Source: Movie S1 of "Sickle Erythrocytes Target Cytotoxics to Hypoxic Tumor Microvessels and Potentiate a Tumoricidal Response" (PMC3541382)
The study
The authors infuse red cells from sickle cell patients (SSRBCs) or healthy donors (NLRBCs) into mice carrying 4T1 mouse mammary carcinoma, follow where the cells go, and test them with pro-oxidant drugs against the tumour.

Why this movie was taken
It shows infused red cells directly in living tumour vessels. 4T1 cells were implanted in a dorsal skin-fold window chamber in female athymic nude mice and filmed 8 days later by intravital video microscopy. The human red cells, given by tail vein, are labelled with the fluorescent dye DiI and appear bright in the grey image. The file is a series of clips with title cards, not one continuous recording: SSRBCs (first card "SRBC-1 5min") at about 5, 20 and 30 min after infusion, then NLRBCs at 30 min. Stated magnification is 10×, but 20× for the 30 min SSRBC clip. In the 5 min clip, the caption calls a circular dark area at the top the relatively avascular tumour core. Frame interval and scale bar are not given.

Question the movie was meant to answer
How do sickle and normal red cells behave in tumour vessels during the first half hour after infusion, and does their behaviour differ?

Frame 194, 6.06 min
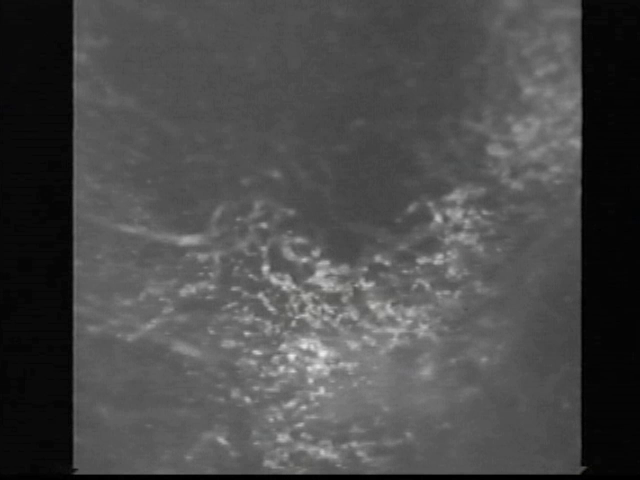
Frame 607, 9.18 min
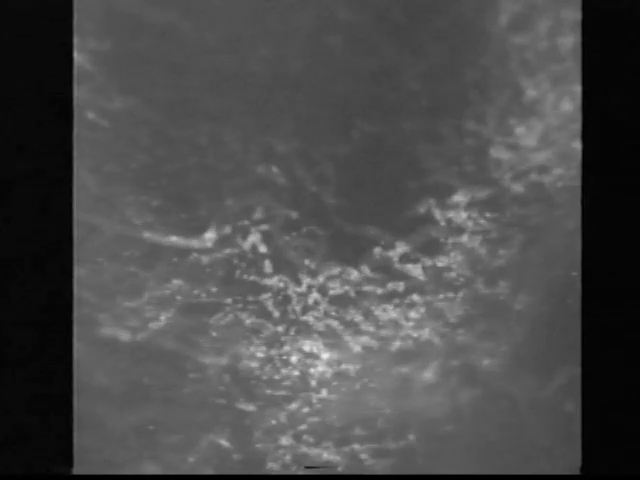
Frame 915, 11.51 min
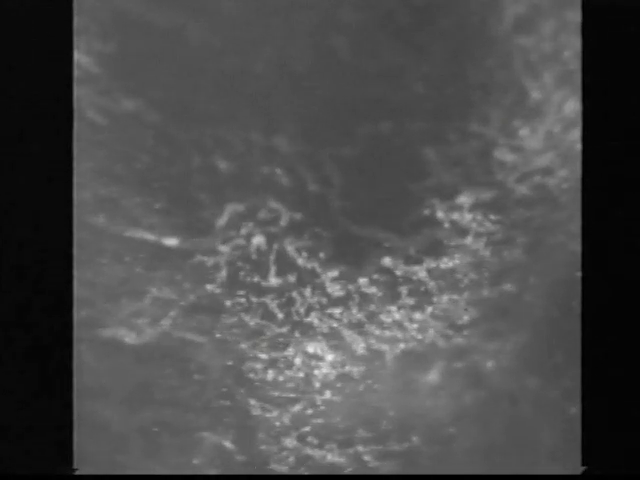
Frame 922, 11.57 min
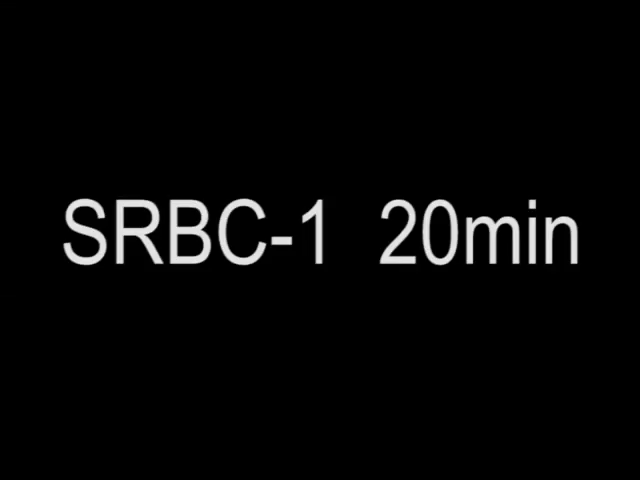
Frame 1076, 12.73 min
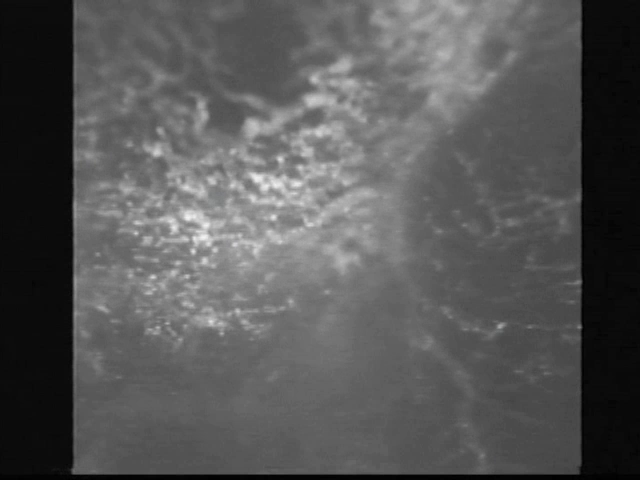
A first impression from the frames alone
Sickle cells are held first away from the core, while the loops nearest the core keep flowing. In the 5 min clip, the margin loops touching the poorly labelled core keep exchanging trains of cells, while the brightest fixed cluster lies further from the core. By the 20 min clip the loops have also become quiet. If oxygen fell toward the core and sickling were the first cause of arrest, the core-side loops might be expected to stop first. The order seen suggests (inference) that early retention depends on endothelial adhesion, vessel calibre, or being on the slow or venous side of the network, and that the loops lose traffic later. Neither oxygen nor flow hierarchy was measured, and a fed loop may be better oxygenated than its position implies.

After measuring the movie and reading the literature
Core-side tumour loops are inflow, still moving
In one tumour field filmed about five minutes after infusion, labelled sickle cells still stream through loops beside the dark core because those loops carry the incoming blood, while stationary cells lie where no flow is visible, both farther out and in another patch beside the same core.

What could not be shown comes first. This is one field in one mouse. The cells were fixed before filming began, so no order of arrest was seen. Passage of cells from the loops into the cluster was not traced. Oxygen, adhesion and vessel type cannot be tested here.

The first reader saw traffic in loops beside the poorly labelled core and fixed cells farther out, and argued against sickling as the first cause. Below the core the picture is real: 73-89% of vessel pixels within 40 px of the core move, against 10-37% beyond 80 px, and fixed grains per vessel area rise about fourfold. Feeder traffic added to the deep area at 10-20% strength was recovered, so bright cells did not simply hide strong flow.

It does not hold all round the core. On the right flank, equally close to the core, vessels carry no detectable traffic and hold 6-8 grains per 1000 vessel pixels, and added traffic is detected there too. Thus 1 of 2 sectors supports 'away from the core'.

Direction is the useful addition. All 13 paths tested move one way. The trunk enters from the left and runs through loops toward the core margin, slowing from 17 to 8 to 5 px per step. Of 5 branches leading away from the core, 4 are slow and 1 is fast. Toward the cluster, inward motion outnumbers outward about 2:1 at 75-90 px, then disappears. So the loops are very probably upstream; that the cluster is filled through them is inferred.

The stronger claim, that network position sets retention, has mixed support. Matched for core distance, grains show no clear trend with distance from the trunk near the core, and a modest rise farther out based on few grains near the trunk. I put this at about even.

By 20 min, in the same tissue, loop fluctuation fell fourfold, but slow flow continued in the notch. Some loops lost label rather than filling, so fewer arriving cells is as plausible as blockage.

The inference against sickling fails: cells deoxygenating in transit would also stop beyond upstream loops. Window-chamber tumours lose oxygen along the flow path (PMC2362789).

The paper reports early adhesion, slowing and occlusion, and itself proposes that unsickled cells adhere first (Fig 8), but I found no flow map in it. The nearest opened work shows rapid adhesion and occlusion by human sickle cells in mouse skin windows (PMC4203776). What remains new is a small, local flow map.

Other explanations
1. Adhesion decides sites. For: the authors propose that deformable unsickled cells adhere first (Fig 8) and show staining on 4T1 vessels (Fig 2); same-assay adhesion within 1-4 min (PMC4203776). Against: no molecule mapped in this field, no blockade. Plausible contributor, 40%; compatible with slow-flow retention.

2. Sickling with a delay, arrest downstream. For: direction and partial slowing. Against: no oxygen or cell shape measured; 1 of 5 outward branches is fast. Contributor, 30%. Not separable from 1.

3. Oxygen falling toward the core fixes cells there first. For: right flank static beside the core. Against: flowing loops below the core. As a general rule, 10%.

4. Optical or depth artefact. Against: injections recovered in the deep area and the flank. For: flow below about 10-20% of the feeder's, or out of focus, would be missed. 15%.

5. No ordering: retention is patchy and bright grains merely hide or replace flow. For: weak grain-versus-distance relations. 30%.

6. For the 20 min quieting only: fewer labelled cells arriving rather than loop obstruction. For: loop contrast at 20-40 px falls 18.8 to 5.7, so label left. Against: the 0-20 px zone keeps it (17.5 to 14.6) and a band still flows. Undecided; the trunk is outside the 20 min view.

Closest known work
Nearest opened: PMC4203776 (passages). Same: human SSRBCs in nude-mouse dorsal windows, adhesion at 1-4 min, progressive occlusion. Differs: TNF-inflamed skin, not tumour; no upstream-to-downstream map in the passages read.
PMC3541382 (source, opened): same movie; adhesion and occlusion, no flow map.
PMC2362789 (opened at passages): window-chamber tumours have 1-2 arteriolar inputs and oxygen falls along the flow path; no sickle cells.
Search entries only, not opened: PMC4496890 (melanoma in sickle mice); PMC6832215 (polymerisation rate as a determinant of vaso-occlusion).
Left as new: only the direction map of this field, showing that core-touching loops are inflow, and the flowing/static contrast between two core-bordering sectors. Venular preference of sickle adhesion is established knowledge I did not retrieve.

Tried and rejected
Correlation with one feeder reference worked only locally. Grains per unit area gave a weaker gradient (1.2-2.7 per 1000 px within 80 px). Fluctuation against trunk distance (rho -0.58 to -0.64) is partly circular, as the trunk is defined by motion; the split-half repeat supports it for motion but hardly for grains. No consistent accumulation trend within the 5 min clip. The feeder lost fluctuation (21 to 13-16) and the notch too (16 to 9) during the 5 min clip, other vessels varied. Core strand L is fast (30 px/step, toward the core), unlike a simple fade toward the core. One left loop at 20 min had no reliable direction. The flank stays static at 20 min. 'Downstream of the loops' was dropped from the title because the cluster connection was not shown.

